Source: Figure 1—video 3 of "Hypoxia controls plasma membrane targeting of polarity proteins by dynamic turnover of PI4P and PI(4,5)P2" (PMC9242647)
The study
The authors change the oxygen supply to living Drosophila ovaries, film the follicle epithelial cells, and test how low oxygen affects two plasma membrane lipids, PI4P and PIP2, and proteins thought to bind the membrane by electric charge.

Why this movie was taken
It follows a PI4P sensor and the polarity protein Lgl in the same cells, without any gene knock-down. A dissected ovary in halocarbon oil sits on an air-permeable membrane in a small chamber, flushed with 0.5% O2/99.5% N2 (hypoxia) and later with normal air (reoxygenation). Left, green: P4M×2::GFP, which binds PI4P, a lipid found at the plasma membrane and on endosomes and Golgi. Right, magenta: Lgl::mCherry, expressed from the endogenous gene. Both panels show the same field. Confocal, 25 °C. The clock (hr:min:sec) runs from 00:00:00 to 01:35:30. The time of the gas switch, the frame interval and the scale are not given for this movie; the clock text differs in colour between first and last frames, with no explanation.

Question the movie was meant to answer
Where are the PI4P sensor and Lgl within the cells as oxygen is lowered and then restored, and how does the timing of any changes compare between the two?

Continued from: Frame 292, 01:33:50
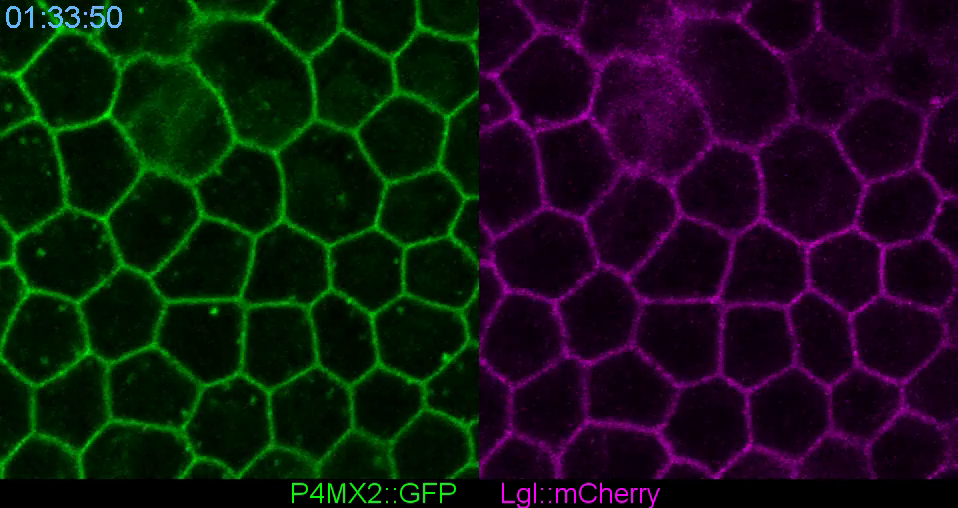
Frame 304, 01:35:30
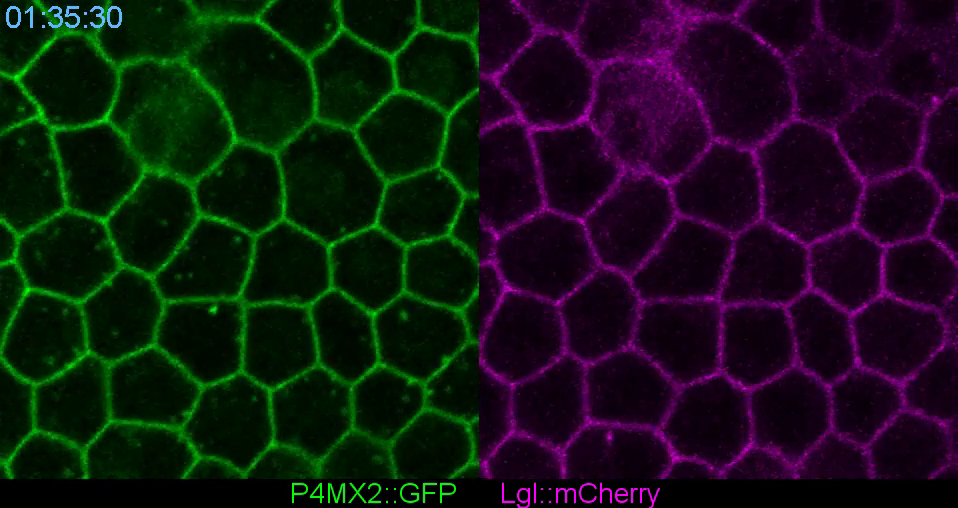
The follicle cells have settled near their recovered state, with no clear redistribution in these last 100 seconds. P4M×2 outlines every cell at a steady level and its internal puncta persist, while Lgl lines nearly all lateral membranes. Border contrast stands at about 85% of its starting value for the sensor and about two thirds for Lgl; late cells, bleaching and drift could each account for part of the shortfall. Only in the far upper corner do Lgl borders stay faint, with some haze around a dark nucleus, so recovery there is unfinished when the movie ends.

The large hazy cell now shows a darker rounded patch within its grainy Lgl signal, while its borders persist. The section probably grazes both its nucleus and an obliquely cut membrane, which favours tilt or focus over renewed release.

Overall, both proteins leave and return reversibly, Lgl first out and last back, so PI4P alone does not explain Lgl binding. A companion movie shows the PIP2 sensor also outlasting Lgl and returning before it, so visible PIP2 alone does not explain it either. An energy-dependent step, perhaps enough combined PI4P and PIP2 charge, remains the likely link, but neither ATP nor PIP2 is measured here, and aPKC phosphorylation is not excluded.

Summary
Follicle cells hold PI4P and Lgl at their lateral membranes. In general, kinases use ATP to maintain PI4P and PIP2, whose negative charge helps bind Lgl. At 0:00 both proteins outlined every cell. Lgl's border contrast halved by about 10 min, Lgl was clearly cytosolic by 11 min and had no visible outlines by about 20 min. The PI4P sensor stayed near full strength until about 25 min, had lost half its border contrast by about 40 min, and was essentially all cytosolic by 58–60 min. The clock changed colour at 1:04, probably marking the return of air. PI4P outlines reappeared in a few cells from about 1:06 and reached nearly every cell by 1:13:50. Lgl followed from about 1:10, lined most cells by 1:23:10 and was still faint in one corner at 1:35:30. At the end the sensor's border contrast was about 85% of its start and Lgl's about two thirds. The sheet stayed intact, so the change is largely reversible. Falling ATP is the probable cause, but it was not measured here; in a companion movie of human HEK293 cells an ATP sensor dims under hypoxia and recovers after the same clock colour change.

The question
The movie answers the localization and timing question clearly. Both proteins move from membrane to cytosol and back, with Lgl first out and last back. At 0:23:00 Lgl is fully cytosolic while PI4P lines every cell. At 1:09:20 the clearest recovered cell has a PI4P outline without an Lgl one, and at 1:28:30 the late corner still shows that mismatch. At 1:35:30 recovery is nearly complete. Sensor-detectable PI4P is therefore not sufficient to hold Lgl. Timing relative to the gas change is only partly answered, because the start of low oxygen is not given and the return of air is inferred. The mechanism is not answered: PIP2, ATP and aPKC activity are unseen, and tight sensor binding may hide early PI4P decline. A companion movie shows a PIP2 sensor fading more slowly than Lgl and returning before it, so PIP2 loss alone is not an obvious explanation; combined charge remains possible.

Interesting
1. Lgl left nearly all cells together, but PI4P returned cell by cell, spreading across the sheet, and Lgl's lag grew from about three minutes to about 15 in the last cells. Cells may differ in energy recovery along an oxygen gradient. The pattern is clear; the cause is uncertain. An ATP sensor imaged with PI4P, with the chamber rotated, would separate these.

2. Most internal PI4P puncta faded by about 18 min, while the plasma membrane pool held, and increased again during recovery. Endosomal or Golgi PI4P may be more energy-sensitive. Confidence is moderate, because focus drifted; the few compact puncta that persisted overlapped Lgl and may not be PI4P. Z-stacks with Golgi and endosome markers would test it.

3. Freed sensor seemed to enter nuclei, rising from about half to two thirds of the cytosolic level, and outlast the cytosolic pool in recovered cells, whereas Lgl stayed excluded. This could reflect slow passive entry and exit, or altered transport. Confidence is moderate. A nuclear marker, an inert GFP of similar size and photobleaching would test it.

4. Cytosolic Lgl signal dimmed during hypoxia and then brightened by about 40% around the first recovering cells from 1:05, before their Lgl outlines formed, while the far corner did not change. Bleaching does not explain a local gain; a change in depth, redistribution or fluorescence might. Confidence is moderate that it happens, low on the cause. Z-stacks and free mCherry imaged alongside would test it.

